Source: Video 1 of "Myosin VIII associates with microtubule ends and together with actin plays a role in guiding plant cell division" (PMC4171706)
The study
The authors use genetics and live-cell imaging, in the moss Physcomitrella patens and in tobacco BY-2 cells, to ask what class VIII myosins, a family of actin-based motors, and actin do in cell division.

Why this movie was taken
It is part of the basic description of the tagged myosin, outside division. A moss protonemal cell expresses Myo8A fused to three copies of mEGFP (Myo8A-GFP), in a line whose five myosin VIII genes were disrupted, together with Lifeact-mCherry, which labels actin filaments. No drug is mentioned for this movie. Both channels were captured simultaneously by variable angle epifluorescence microscopy (VAEM), used here to view the cell cortex. Three panels, left to right: Lifeact-mCherry (labelled LA-mCherry, grey), Myo8A-GFP (grey), and the merge (Myo8A-GFP green, Lifeact-mCherry red). Acquired at 13 frames per second, 250 frames; the printed clock runs from 0 to 18 s. Playback is 15 frames per second, close to real time. Scale bar 2 µm.

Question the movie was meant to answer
Where is the Myo8A-GFP signal relative to actin filaments at the cortex, and how does each behave over time?

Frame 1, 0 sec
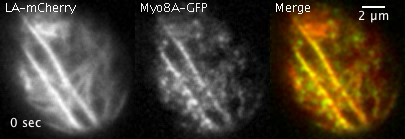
The cortex of this moss protonemal cell, the thin cytoplasm beneath the plasma membrane, holds an actin network that supports transport and organisation at the cell surface. Lifeact-mCherry marks its filaments. Myosin VIII motors bind actin through an ATP-driven head, while their tails are thought to attach to membrane or other cargo; in other plants, class VIII myosins occur at the plasma membrane, plasmodesmata and endosomes. Because the cell's five myosin VIII genes are disrupted, Myo8A-GFP reports the motor without intact native copies competing for sites. The movie asks whether Myo8A stays with actin, and whether it moves along filaments, comes and goes, or is carried as filaments rearrange.

At the start, actin is organised as two thick, nearly parallel cables, probably bundles of many filaments, among finer, crossing strands. Myo8A lines both cables in uneven, beaded stretches with gaps, so it occupies them patchily. Many other Myo8A puncta lie between the cables, where they could sit on fine filaments or on membrane; one image cannot separate these. Actin abundance alone does not set Myo8A level: an actin-rich patch beside the cables' upper ends carries comparatively little, which also argues against simple bleed-through between channels. Movement cannot yet be judged.

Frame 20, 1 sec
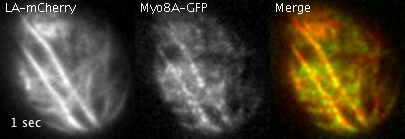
Myo8A rearranges within a second or so on actin cables that barely move, so the motor's pattern is far more changeable than its main track. The two thick cables keep their course, while only the finer strands beside them shift modestly. Along the cables, nearly continuous Myo8A stretches break into separate beads. On the upper longer cable, Myo8A's excess over its surroundings falls by about half while Lifeact stays strong. Meanwhile a hazier, finely mottled Myo8A signal strengthens between and around the mid-cables, and total Myo8A signal rises by roughly a tenth.

Because the cables persist, their disassembly cannot explain the upper loss. The rise in total shows that the haze is not only Myo8A shed from the cables: more of it has entered the imaged layer, perhaps with membrane or cytoplasm, or by a small drift in depth, although Lifeact, recorded simultaneously, stays sharp. Lower on the cables, this haze hides Myo8A more than Myo8A leaves. Individual puncta cannot be followed confidently, so motor-driven travel is not shown. Class VIII myosins have only minor motor activity compared with class XI (PMC13680279), which makes walking alone an unlikely cause.

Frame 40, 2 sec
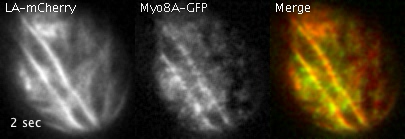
Myo8A keeps redistributing over a lasting actin scaffold, but the haze around the mid-cables has not reversed. Beads along the two thick cables give way to a scattered, finely punctate pattern around them, then Myo8A again traces both cables, including upper stretches where it had faded. This return is only partial: on the upper longer cable Myo8A's excess over its surroundings is still about half of what it was at the start, and the signal beside the mid-cables stays roughly a fifth above its first-second level. The brief fading and return is therefore a fluctuation on top of a slower change.

Since the actin cables hold their course throughout, repeated binding and release, or membrane-bound Myo8A jostling near the cables, fits better than track turnover. Small focus changes or noise in the dim signal could contribute, and no punctum can be followed well enough to show walking.

Regional preference outlasts this flicker: Myo8A stays rich around the mid-cables but sparse among the fine actin strands on the far flank, which shift and blur. Something besides actin, perhaps membrane sites, probably helps set where it gathers, although uneven cortical illumination could exaggerate the contrast.

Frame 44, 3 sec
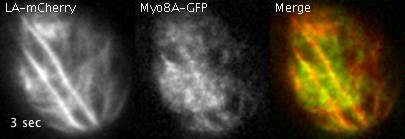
Myo8A becomes less tied to the two actin cables and spreads into a dense, mottled pool around their middle stretches. This takes only about a third of a second, while the cables hold their course. Beads along the mid-cables blur into signal that fills the space between and beside them. Myo8A fades along the lower cable ends, where Lifeact stays strong, yet it still traces a short upper stretch of one cable.

The pool regains the place and strength of the earlier mid-cable haze after a dip of roughly 15%, so the clear beading on both cables was the brief departure and the haze is becoming the usual state. Myo8A may be leaving actin for nearby membrane or cytoplasm, since free protein could spread this far in that time. Alternatively, Myo8A-bearing cytoplasm or membrane may be moving in just beneath the cortex; the pool's fairly abrupt lower edge fits a bounded compartment. A slight depth change remains possible, but steady Lifeact makes a large one unlikely.

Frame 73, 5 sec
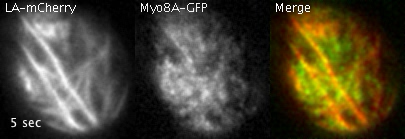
Actin builds a new connection here: a fine Lifeact strand branches from the shorter cable toward the longer one and becomes distinguishable over these two seconds, probably by moving into the cortex or by bundling. The thick cables keep their course while this strand and others on the flank rearrange, so the scaffold is stable but not static.

Myo8A stays abundant around the mid-cables, within about a tenth of its level at 3 sec, so the pool persists while its fine texture keeps changing. Within it, Myo8A forms beads and short streaks along both cables, then traces the upper part of the longer cable clearly. By 5 sec Myo8A also extends over the lower cable ends and toward the flank, while a thin line still marks the upper cable. The actin-associated and dispersed populations therefore coexist. The pool's lower edge did not persist, which weakens my suggestion of a bounded compartment.

Myo8A probably exchanges between actin and nearby membrane or cytoplasm, or moving cytoplasm carries it past the cables. Coarse clusters change too quickly to follow, so these frames show no walking.

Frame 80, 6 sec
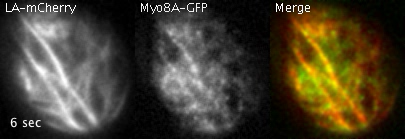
Myo8A gathers back onto the longer actin cable in about half a second, as the mid-cable pool thins, another swing toward the actin-associated state. The line that marked only the cable's upper part now continues into the middle as bright beads. The pool recedes from the far flank and stays strongest around the shorter cable. Myo8A also briefly lines an oblique strand crossing toward the flank, along the course of a fine actin strand, so it can use finer actin as well as thick cables.

Both cables hold their course, so Myo8A is probably being recruited to existing actin, or becoming visible there as overlapping cytoplasmic signal clears. Two mid-cable beads, once formed, keep nearly the same positions for about a quarter of a second. That qualifies my view that clusters change too fast to follow: these look briefly held rather than rapidly transported, perhaps by membrane attachment, though slow walking would not show in so short a time.

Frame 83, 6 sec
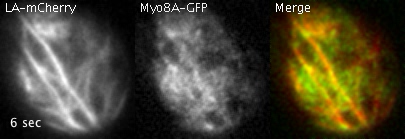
Myo8A's line on the longer actin cable breaks up within about a quarter of a second, so its clear return there was brief. The upper beads first merge into a nearly continuous thin line along the cable. That line then dims and breaks into haze, most abruptly in the last tenth of a second, while Myo8A brightens around the shorter cable. The loss is partial: about two-thirds of Myo8A's contrast on the upper cable remains. Both cables stay put and Lifeact stays strong, so the track is not what was lost.

The speed is informative. In Arabidopsis, the class VIII myosin ATM1 binds actin with high affinity (PMC13680279), so near-simultaneous release along the whole cable would be surprising. A bound fraction may remain while Myo8A on membrane or in cytoplasm shifts beside the cable and masks it, though noise in this dim signal could exaggerate the break. Myo8A remains near the earlier upper mid-cable bead, modestly supporting a locally held site; directed travel is still not shown.

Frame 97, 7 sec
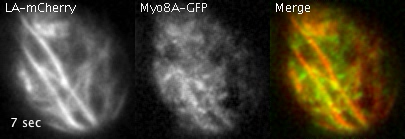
Myo8A again alternates between actin-associated and dispersed states, and this cycle touches both cables. Within about two-tenths of a second it gathers into beads along the longer cable and the upper part of the shorter one. The beads then loosen, and the mid-cable pool refills over roughly the next half second. By 7 sec the pool has thinned unevenly, leaving clusters and streaks around the middle and along the lower cable ends, while the upper cables carry little Myo8A despite strong Lifeact. The cables keep their course, so these are changes in Myo8A's distribution, not the track's.

A Myo8A-poor gap between the upper cables persists, changing outline, as the signal around it fluctuates. An organelle or vacuole pressed near the cortex might exclude Myo8A-bearing cytoplasm there, which would fit part of the pool being cytoplasmic; a lack of membrane sites is equally possible. Beads do not hold their identity long enough to show walking.

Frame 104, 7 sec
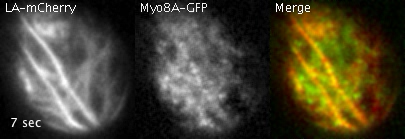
Myo8A runs through another dispersal and return in about half a second, and this time it regathers at matching levels on both cables. The mid-cable pool first fills in, swallowing its clusters and streaks, and is densest around the shorter cable. Myo8A then appears as a short streak on the shorter cable and a thin line with a bright bead on the longer one, while the pool around them persists. By the end the line has broken up, leaving scattered clusters over Lifeact-marked cables that have barely moved.

The streak and bead keep nearly the same places for about two-tenths of a second as neighbouring signal changes. This supports brief holding on actin, probably by motor binding, perhaps helped by membrane attachment. It also shows that actin-bound and dispersed Myo8A coexist, so my "switching" between states overstated it: the balance shifts locally. The gap between the upper cables remains, consistent with, but not proving, an excluding organelle.

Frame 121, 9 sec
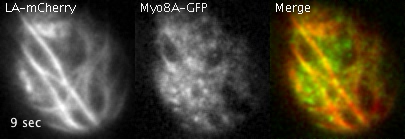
Myo8A keeps its association with the longer actin cable while the beads that show it come and go. It brightens on the upper longer cable, the lower shorter cable and, more faintly, a fine strand toward the flank. A thin line then runs through the middle of the longer cable, breaking into beads within about a quarter of a second. Averaged along its upper stretch, the cable stays richer in Myo8A than its surroundings throughout, so turnover of individual clusters does not mean loss of the association. Myo8A probably rebinds existing tracks; walking is still not shown.

Actin's linking strand between the two cables strengthens, and Myo8A becomes modestly enriched along it too, which supports use of fine strands.

The absences last longer than the beads. Myo8A stays low between the upper cables and in a rounded patch beside the longer one, both also poor in Lifeact. An organelle displacing cortical cytoplasm could explain this, though a sparse actin mesh would look similar. By the end a single Myo8A spot sits inside the rounded patch, so it is not wholly excluded there. A smaller gap between the mid-cables persists, ending ringed by beads; Myo8A may be confined to the surrounding mesh or to membrane around it.

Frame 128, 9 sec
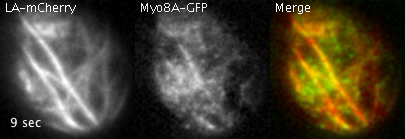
Myo8A re-forms a line on the longer actin cable within about a fifth of a second, then keeps it for roughly a quarter of a second while the surrounding pool keeps changing. The line begins on the upper cable as a streak, breaks into segments, then joins through the middle. Its uppermost part fades as the lower part fills in, but the segments change too much to show sliding or walking. A short streak also marks the lower shorter cable, and faint Myo8A follows a fine strand toward the flank.

Both thick cables stay put, so Myo8A is probably binding along existing actin at several places, or membrane carrying it is settling there.

The mid-cable gap loses its ring of beads but remains somewhat poorer in Myo8A than its surroundings, as it does in Lifeact. The rounded patch beside the longer cable, by contrast, momentarily reaches the Myo8A level around it although Lifeact remains low there. This weakens my organelle explanation for that patch: sparse actin, with mobile Myo8A drifting through, now fits at least as well.

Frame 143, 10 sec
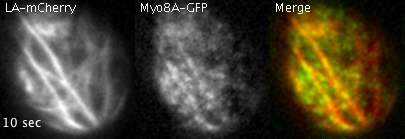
Myo8A keeps returning to the same stretch of the longer actin cable. Over about a second, Myo8A first forms beads and streaks on the upper parts of both cables. A streak stays near one place above the middle of the longer cable for roughly half a second, fades as the pool thickens, then reappears there by the end. This is also the stretch where Lifeact stands out most, and a Myo8A-poor gap beside it makes the motor easier to see. More actin to bind may therefore explain the recurrence, without a special capture site. Binding by the motor head, perhaps with membrane attachment, would still explain it better than passing cytoplasm alone. A held streak argues against fast transport, though slow walking could escape notice.

Midway, Myo8A concentrates where the shorter cable meets a fine cross-strand and apparently follows both, so it may favour junctions that offer more actin. The pool then briefly obscures much of this pattern before both cables are beaded again. The gap between the upper cables persists until the very end, when it becomes shallower, so a fixed excluding organelle remains possible.

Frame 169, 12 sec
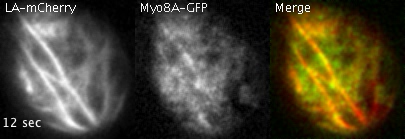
Myo8A returns to the same stretch of the longer actin cable, as expected if the motor keeps rebinding where actin is most abundant. A short streak above the cable's middle fades as Myo8A appears farther down the cable, then returns after roughly half a second as a line forms along the upper cable. Myo8A persists there, ending as a bright streak with a separate bead near a fine cross-strand. That bead again fits a preference for junctions. Rebinding is likely, perhaps at membrane contacts; separate segments appearing and fading do not establish walking. The fading is relative: this stretch stays richer in Myo8A than its surroundings even between streaks.

The thick cables stay put while the fine flank strands blur. The Myo8A-poor gap between the upper cables becomes deep again, so its earlier shallowing did not mean a lasting loss. Another gap, beside the lower longer cable, is briefly rimmed by Myo8A, then shrinks. Farther out on that flank, Myo8A builds up over about the first second and fluctuates, ending as a rounded patch, probably on moving membrane or in cytoplasm around an organelle.

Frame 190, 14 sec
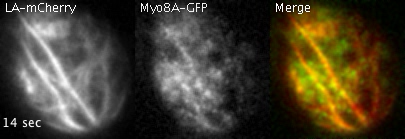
Myo8A stays on the upper part of the longer actin cable, at about the strength it has had since the first few seconds. Over roughly a second and a half, its short streak lengthens into a thin line, weakens and shifts, breaks into beads, then becomes a line again. The thick cables hold their course while fine strands rearrange, so continued rebinding to a lasting track probably maintains this association. The changing beads still do not establish walking. Elsewhere, Myo8A briefly gathers along the lower shorter cable, then scatters into clusters, so holding varies from place to place.

The rounded flank patch fades irregularly, recovering once before losing about half its signal by the end of the interval, so it was not a stable docking site; moving membrane or cytoplasm fits better. A Myo8A-poor gap, also low in Lifeact, then stands out beside the lower longer cable, but its outline does not stay sharp. The gap between the upper cables remains recognisable throughout, modestly restoring the case for an organelle there, though a sparse actin mesh is still possible.

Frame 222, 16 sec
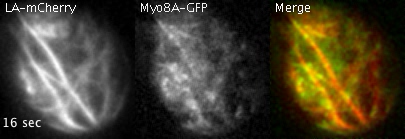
Myo8A marks much of the longer actin cable and then thins along its middle again, so a complete line does not last even though some Myo8A remains on the cable. Over about a second and a half, the upper streak gives way to beads through the middle. These are replaced by a thin, nearly continuous line reaching the lower cable, more of its length than the favoured stretch I stressed. Within roughly the next half second, Myo8A remains clear mainly at the uppermost end, while clusters persist around the shorter cable. Separate beads appearing before the line fit binding at many sites better than spread from one end, but do not show walking.

Actin also changes modestly: the fine strand linking the two cables, present for many seconds already, weakens and then becomes distinct again. Myo8A along it is almost lost and then regained, so the motor follows this fine strand roughly in step with Lifeact. That fits binding wherever actin is available, with or without a junction.

Myo8A briefly rings the rounded, Lifeact-poor patch beside the longer cable, partly reviving an organelle as its cause.

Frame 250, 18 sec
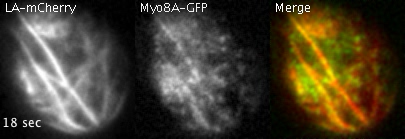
Myo8A loosens and then re-forms its line on the longer actin cable, so the movie ends with clusters still coming and going on a lasting scaffold. The mid-cable pool first spreads across both cables. Over about the last second, a short streak above the longer cable's middle lengthens into a line, which breaks into beads as Myo8A also lines the lower shorter cable. The brightest stretch appears lower each time, but Myo8A was already concentrated there earlier, so patchy rebinding explains this at least as well as walking.

Myo8A stays modestly enriched along the strand linking the cables and ends clustered near where it meets the longer one, which keeps junction preference possible but unproven. The gap between the upper cables also persists, poor in both Myo8A and Lifeact; an organelle or sparse actin could explain it.

Overall, Myo8A is a continuous but patchy resident of stable cables: its clusters last fractions of a second, yet the cables stay enriched on average. It probably exchanges between actin and nearby membrane or cytoplasm, held briefly by its motor head. Turnover of the thick cables cannot explain these changes, and directed transport was never demonstrated.

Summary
The cortex of this moss cell holds a lasting actin scaffold on which Myo8A is continuously present but constantly rearranged. Two thick cables, probably filament bundles, kept their course from 0 to 18 sec, while finer strands shifted and a strand linking the cables became visible at about 4 to 6 sec and then stayed, with changes in strength. Myo8A changed in two ways. Over the first 2 to 3 sec, its contrast on the upper longer cable fell by about half while signal around the mid-cables rose by roughly a fifth. After that both were steady on average, with flicker on top: beads and lines formed and broke up within a few tenths of a second (about 6, 7, 9, 10 and 18 sec), but Myo8A on the longer cable never fell to the level of its surroundings. Myo8A probably exchanges between actin, bound through its motor head, and nearby membrane or cytoplasm. Changes in depth and noise in the dim signal may exaggerate the swings.

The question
Myo8A does associate with cortical actin. It was enriched along the longer cable in every frame, whereas the same path displaced across the cell showed no enrichment on average, so chance overlap is not the explanation. It was also weakly enriched on the linking strand. In the companion movie of this study, averaged Myo8A forms strands in the control cell but isolated dots after latrunculin B, which fits lines that depend on actin. The overlap is incomplete, since many puncta lie between cables. Bleed-through cannot account for most of it, because Myo8A contrast halved while Lifeact did not and their rapid fluctuations were almost unrelated. The behaviours also differ: thick cables persist and fine strands rearrange over seconds, while Myo8A's fine pattern is largely replaced within about two-tenths of a second. No consistent travel along the cables was found; sustained movement of many clusters at about 2 µm/s would have been detected, but slow walking would not. The movie does not show where unbound Myo8A resides, or whether its binding alters actin.

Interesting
1. Myo8A lined the cables most clearly in the first second. Total Myo8A signal rose rather than fell, so bleaching alone does not explain the loss of contrast; Myo8A may have entered the imaged layer with cytoplasm or membrane, illumination may have disturbed binding, or focus may have drifted. Confidence is high for the change, low for the cause. Varying laser power, a delayed start and a cytosolic reference would test this.

2. Myo8A returned most visibly to the upper longer cable. Lifeact also stood out most there, so available actin may explain it; membrane contacts, such as the actin–membrane tethering reported for the class VIII myosin ATM2 (PMC13680279), may add to it. Confidence is moderate. Single-molecule dwell times, a membrane marker and motor or tail mutants would help.

3. Myo8A stayed sparse relative to actin on the far flank, and a gap roughly 1 µm across between the upper cables stayed poor in both Myo8A and Lifeact throughout. Membrane sites, organelles or actin-binding proteins may limit access. The Lifeact-rich patch by the cables' upper ends was also Myo8A-poor at 0 sec but gained Myo8A later, so access can change within seconds. Confidence is moderate, given uneven illumination. A uniform cytosolic or membrane reference and an organelle marker would test this.

